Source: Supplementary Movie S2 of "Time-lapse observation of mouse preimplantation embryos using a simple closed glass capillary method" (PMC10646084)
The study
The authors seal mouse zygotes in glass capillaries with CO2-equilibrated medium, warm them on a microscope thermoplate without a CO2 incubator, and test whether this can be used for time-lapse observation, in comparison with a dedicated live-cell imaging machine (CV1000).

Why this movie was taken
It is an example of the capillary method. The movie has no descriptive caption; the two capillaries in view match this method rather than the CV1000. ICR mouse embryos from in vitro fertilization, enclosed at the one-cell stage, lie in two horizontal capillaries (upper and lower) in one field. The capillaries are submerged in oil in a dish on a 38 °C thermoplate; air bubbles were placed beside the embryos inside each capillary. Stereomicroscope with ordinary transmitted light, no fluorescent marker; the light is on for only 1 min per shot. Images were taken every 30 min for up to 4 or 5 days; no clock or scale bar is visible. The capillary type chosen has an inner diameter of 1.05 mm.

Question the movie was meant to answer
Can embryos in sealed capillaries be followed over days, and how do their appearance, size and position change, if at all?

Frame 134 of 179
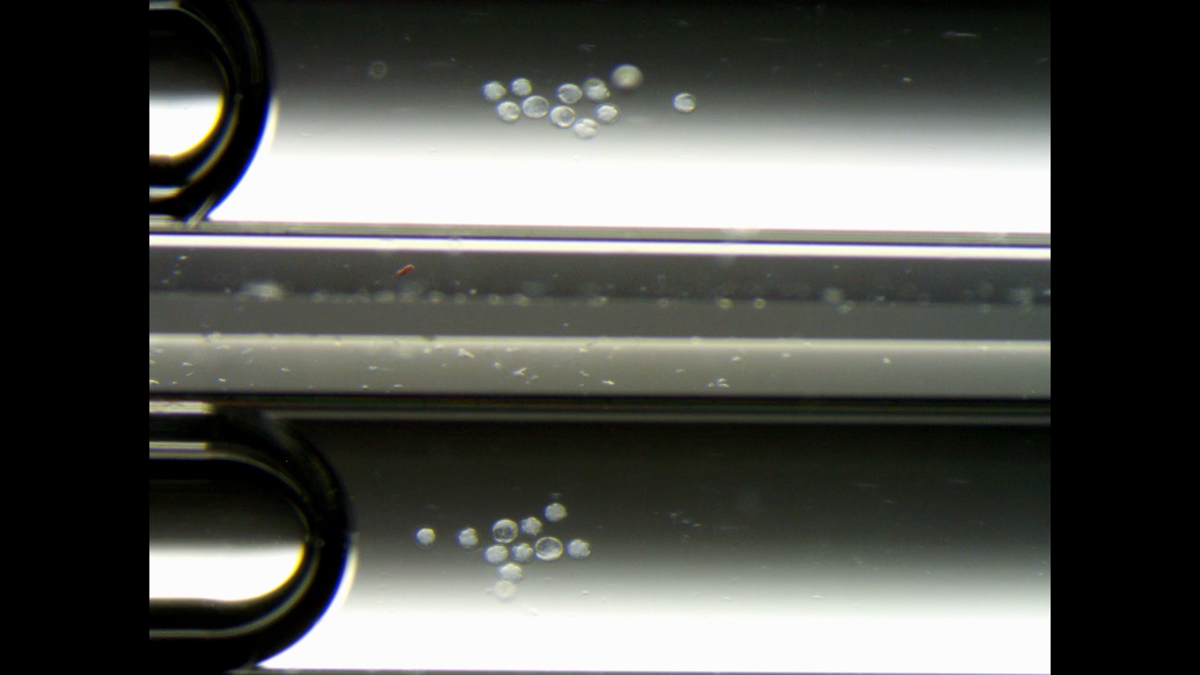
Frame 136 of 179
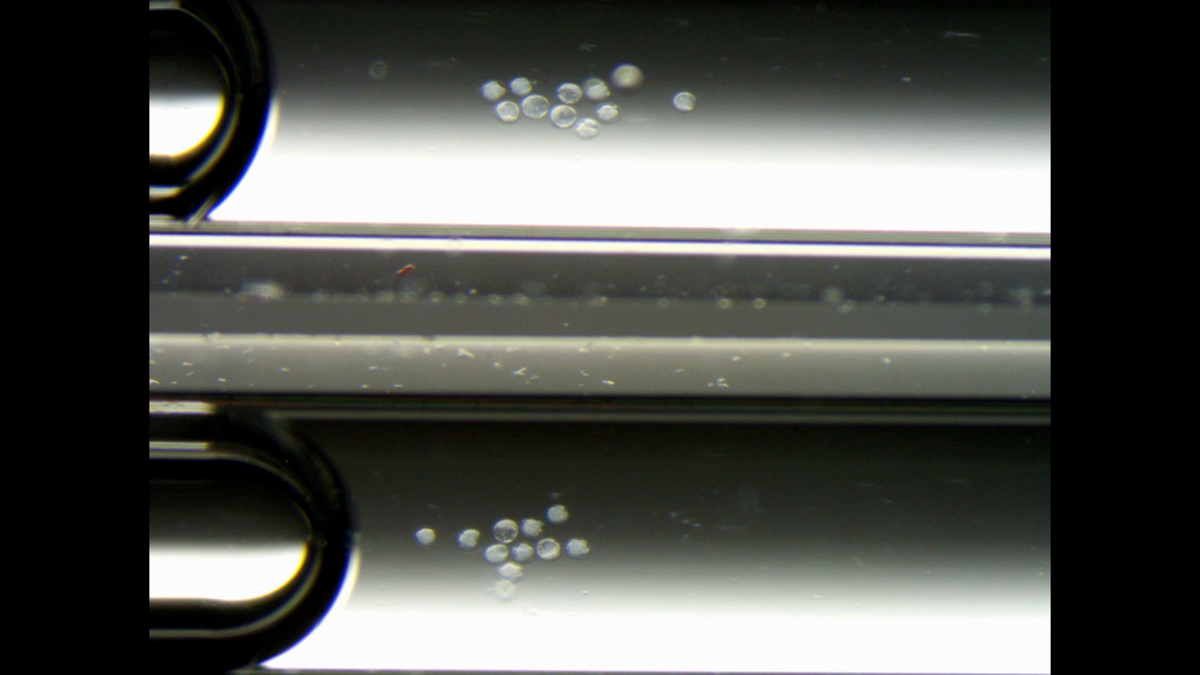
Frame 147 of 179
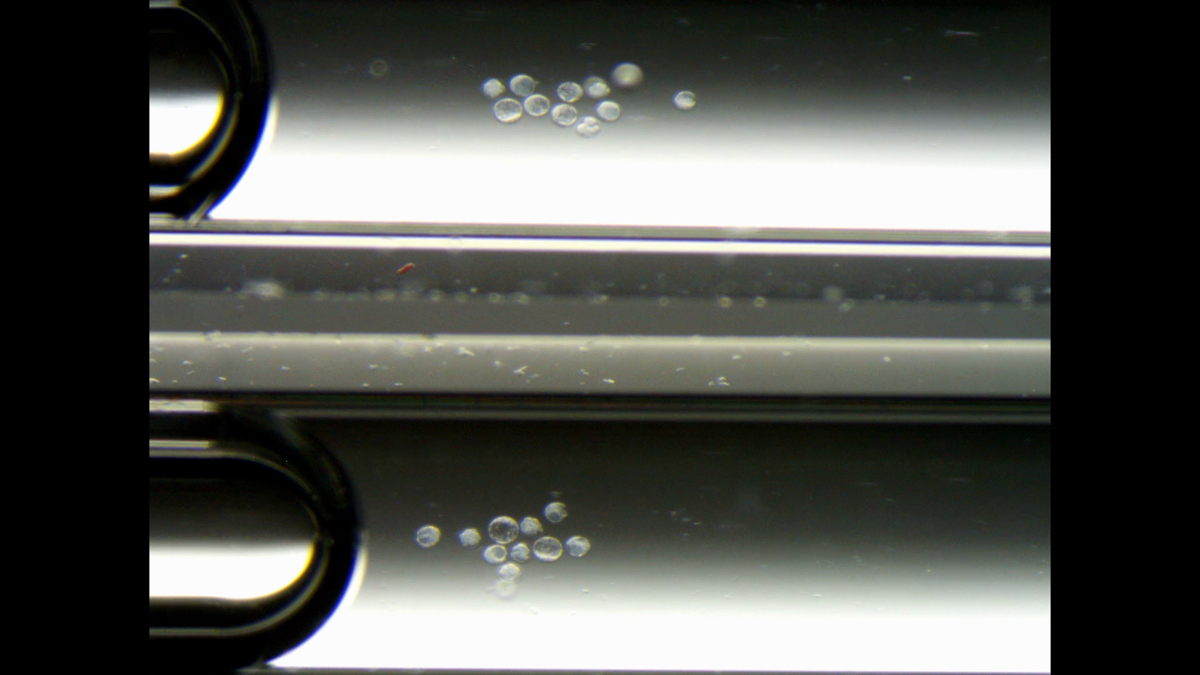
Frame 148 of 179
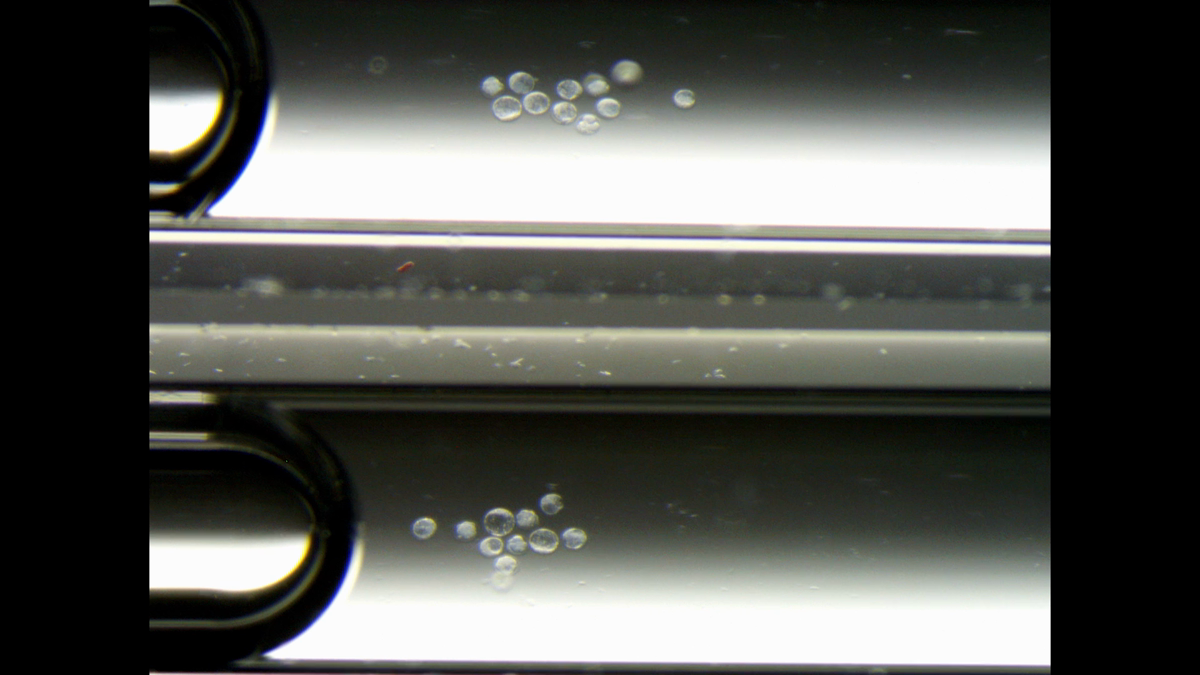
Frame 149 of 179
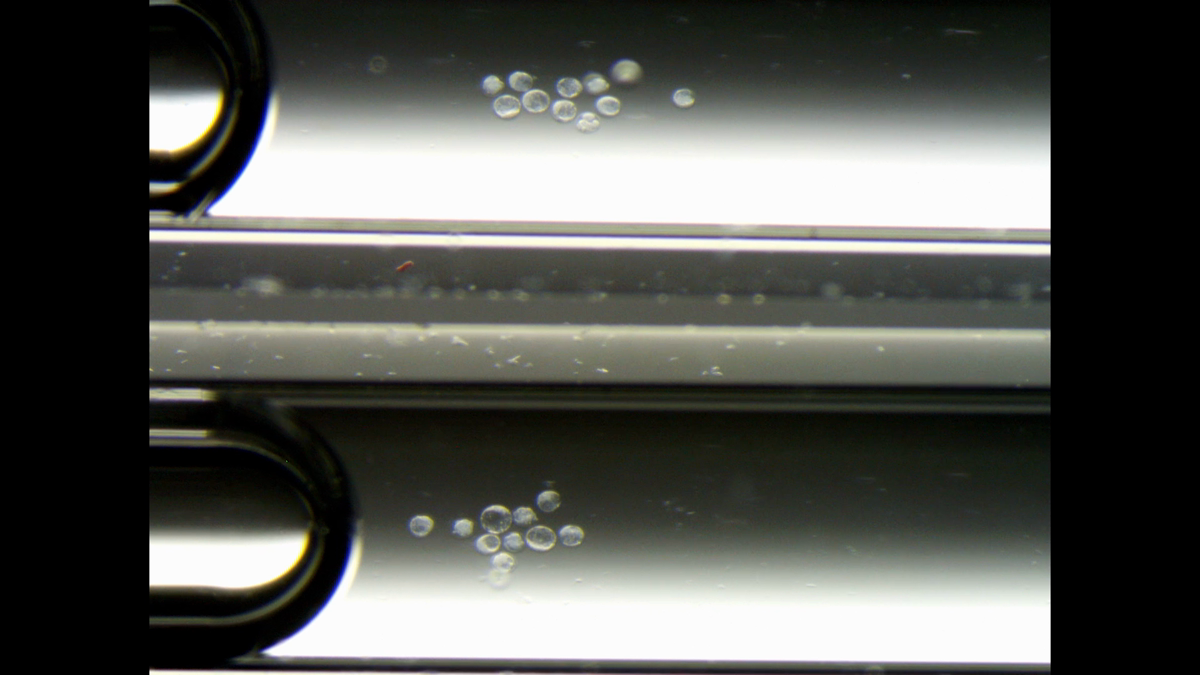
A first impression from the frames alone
One blastocyst collapses repeatedly, with shortening intervals between collapses. This embryo shrinks at about 67, 78, 84.5 and 88.5 h and regains its size after each of the first three collapses. The gaps are about 11, 6.5 and 4 h, so they shorten each time, while the neighbouring left-hand leader stays expanded. It is known that blastocoel pressure can open trophectoderm junctions and that the cavity then refills. The acceleration is not explained by the background. It is my inference that the epithelium may reach its rupture point sooner each cycle, through faster pumping as trophectoderm cells multiply, incomplete repair at the same weak site, or more frequent mitoses. Four events in one embryo could also give this order by chance.

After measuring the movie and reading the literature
One mouse blastocyst deflated four times, ever sooner
One mouse blastocyst in a sealed glass tube deflated four times, with gaps of about 11, 6.5 and 4 hours, but only two of five embryos with at least three deflations showed shortening gaps, so the speeding-up is one embryo's pattern and not a rule.

The shortening of gaps did not hold up across embryos. Among five embryos with at least three collapses and usable tracks, two shorten throughout (this one: 22, 13, 8 frames; S1 g1: 13, 8), two lengthen (S1 g5: 7, 15; S1 g9: 12, 17) and one is mixed (upper u4: 25, 6, 9). This meets the reader's own refuting condition. Tests of mechanism, which need junction, nuclear or tracer markers, cannot be run here.

The observation itself is confirmed. The right-hand lower blastocyst shrinks at frames 135, 157, 169-170 and 178, losing about 29, 20, 17 and 14% of its area against fit scatter near 1-1.5%. Both axes shorten each time, so it does not simply roll. Drift, duplicated frames and a shared brightness change do not explain it. With a frame every 30 min the gaps are about 11, 6.5 and 4 h. The third event spans two frames, and refilling after the fourth is not seen.

Collapse is common: 9 of 12 usable embryos in this movie and 8 of 10 in the capillary half of Movie S1; the CV1000 half shows it by eye. Three descending gaps have a one-in-six chance in any one embryo, and this one was picked after looking. A movie that ends also favours short late gaps.

Why did this embryo speed up? Regaining its previous peak took about 4-4.5, 3.5-4 and 3.5 h. What fell was the further growth before bursting: about 6, 2 and 0-0.5 h, as peak size rose by about a third, a tenth, then 1-5%. Refilling by volume rose about 40% once, then stayed flat, so faster pumping explains at most part. Across 21 pairs, gap goes with peak growth (Spearman 0.70), but partly automatically. Against a simple rule, refilling time ranged from 2 to 20 frames between embryos, and in 4 of 21 pairs the next burst came at slightly smaller size. Drop size did not predict the gap (Spearman 0.22, p = 0.31). A size ceiling is my inference for this embryo only.

The source text, all four figures and the supplement give no account of collapse. Collapse and re-expansion in mouse blastocysts are known (PMC5383253). Only this embryo's gap sequence is left, and Niimura 2003, which could not be opened, may cover even that. A real, ordinary event with an unremarkable sequence.

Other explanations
None can be tested for mechanism here, as there is no junction, nuclear or tracer marker. 1. Faster pumping with more trophectoderm cells: volume slope, assuming a spheroid, rises about 40% after the first collapse (926 to 1289 px3/h), then is flat (1254) while the gap still falls. At most a part; 25% that it matters. 2. Weak site not fully repaired: against it, each collapse in R comes at a larger size and 17 of 21 pairs across embryos do too; for it, 4 pairs come 1-3% smaller. Not excluded; 10%. 3. More frequent mitoses: untested; 10%. 4. Smaller collapses refill sooner: drops in R do shrink (about 29, 20, 17, 14%), but across 23 pairs gap and preceding drop do not correlate (Spearman 0.22, p = 0.31). 5. Roll, focus or drift: both axes fall and neighbours do not; under 3%. 6. Shared temperature or lamp disturbance: collapses fall mostly at different frames in different embryos, but no temperature record exists; under 5% as cause of all four. 7. The movie's end favours short late gaps; real bias, size unmeasured.

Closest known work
Nearest: PMC5383253 (opened). Same: mouse blastocysts collapse and re-expand in time-lapse; it attributes collapse to trophectoderm rupture and fluid leak and cites Niimura 2003 on contractions. Differs: it studies figure-of-eight hatching; the passages read give no successive gaps. What is left as new is only one embryo's 11, 6.5, 4 h sequence and its flattening peak size. PMC6334947 (opened): human thawed blastocysts, contractions counted with area before and after; no gap sequence in passages read. PMC12043133 (opened): mouse blastocyst area with sodium imaging, a sodium rise before one collapse; no gap sequence in passages read. PMC6912163 (opened): no match for collapse or oscillation. PMC6993169 and PMC10546075 (not opened): spontaneous collapse in human embryos as prognosis. Niimura 2003 itself, and Chan 2019 and Ruiz-Herrero 2017 (recalled only), could not be found and may already report gaps.

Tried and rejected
Unregularised backward tracking: good for R, but the left leader's outline merged with a neighbour, so it was refitted with shape limits. The limited fit understates R's first peak (519 against about 565), so amplitudes come from checks's +43% for the first step is less reliable than a check's +33-35%. A check crashed at plotting; its saved tracks were used. Texture segmentation of the CV1000 panel failed because masks merged; that panel is by eye only. Tracks of botL, u1, u7, u9 and tR2 are unreliable and left out of a check counts; botL's 9, 8 was not counted. Drop size as predictor of gap: no correlation. Constant refilling time across embryos: rejected, 2-20 frames. Searches for pressure-oscillation models found nothing relevant.

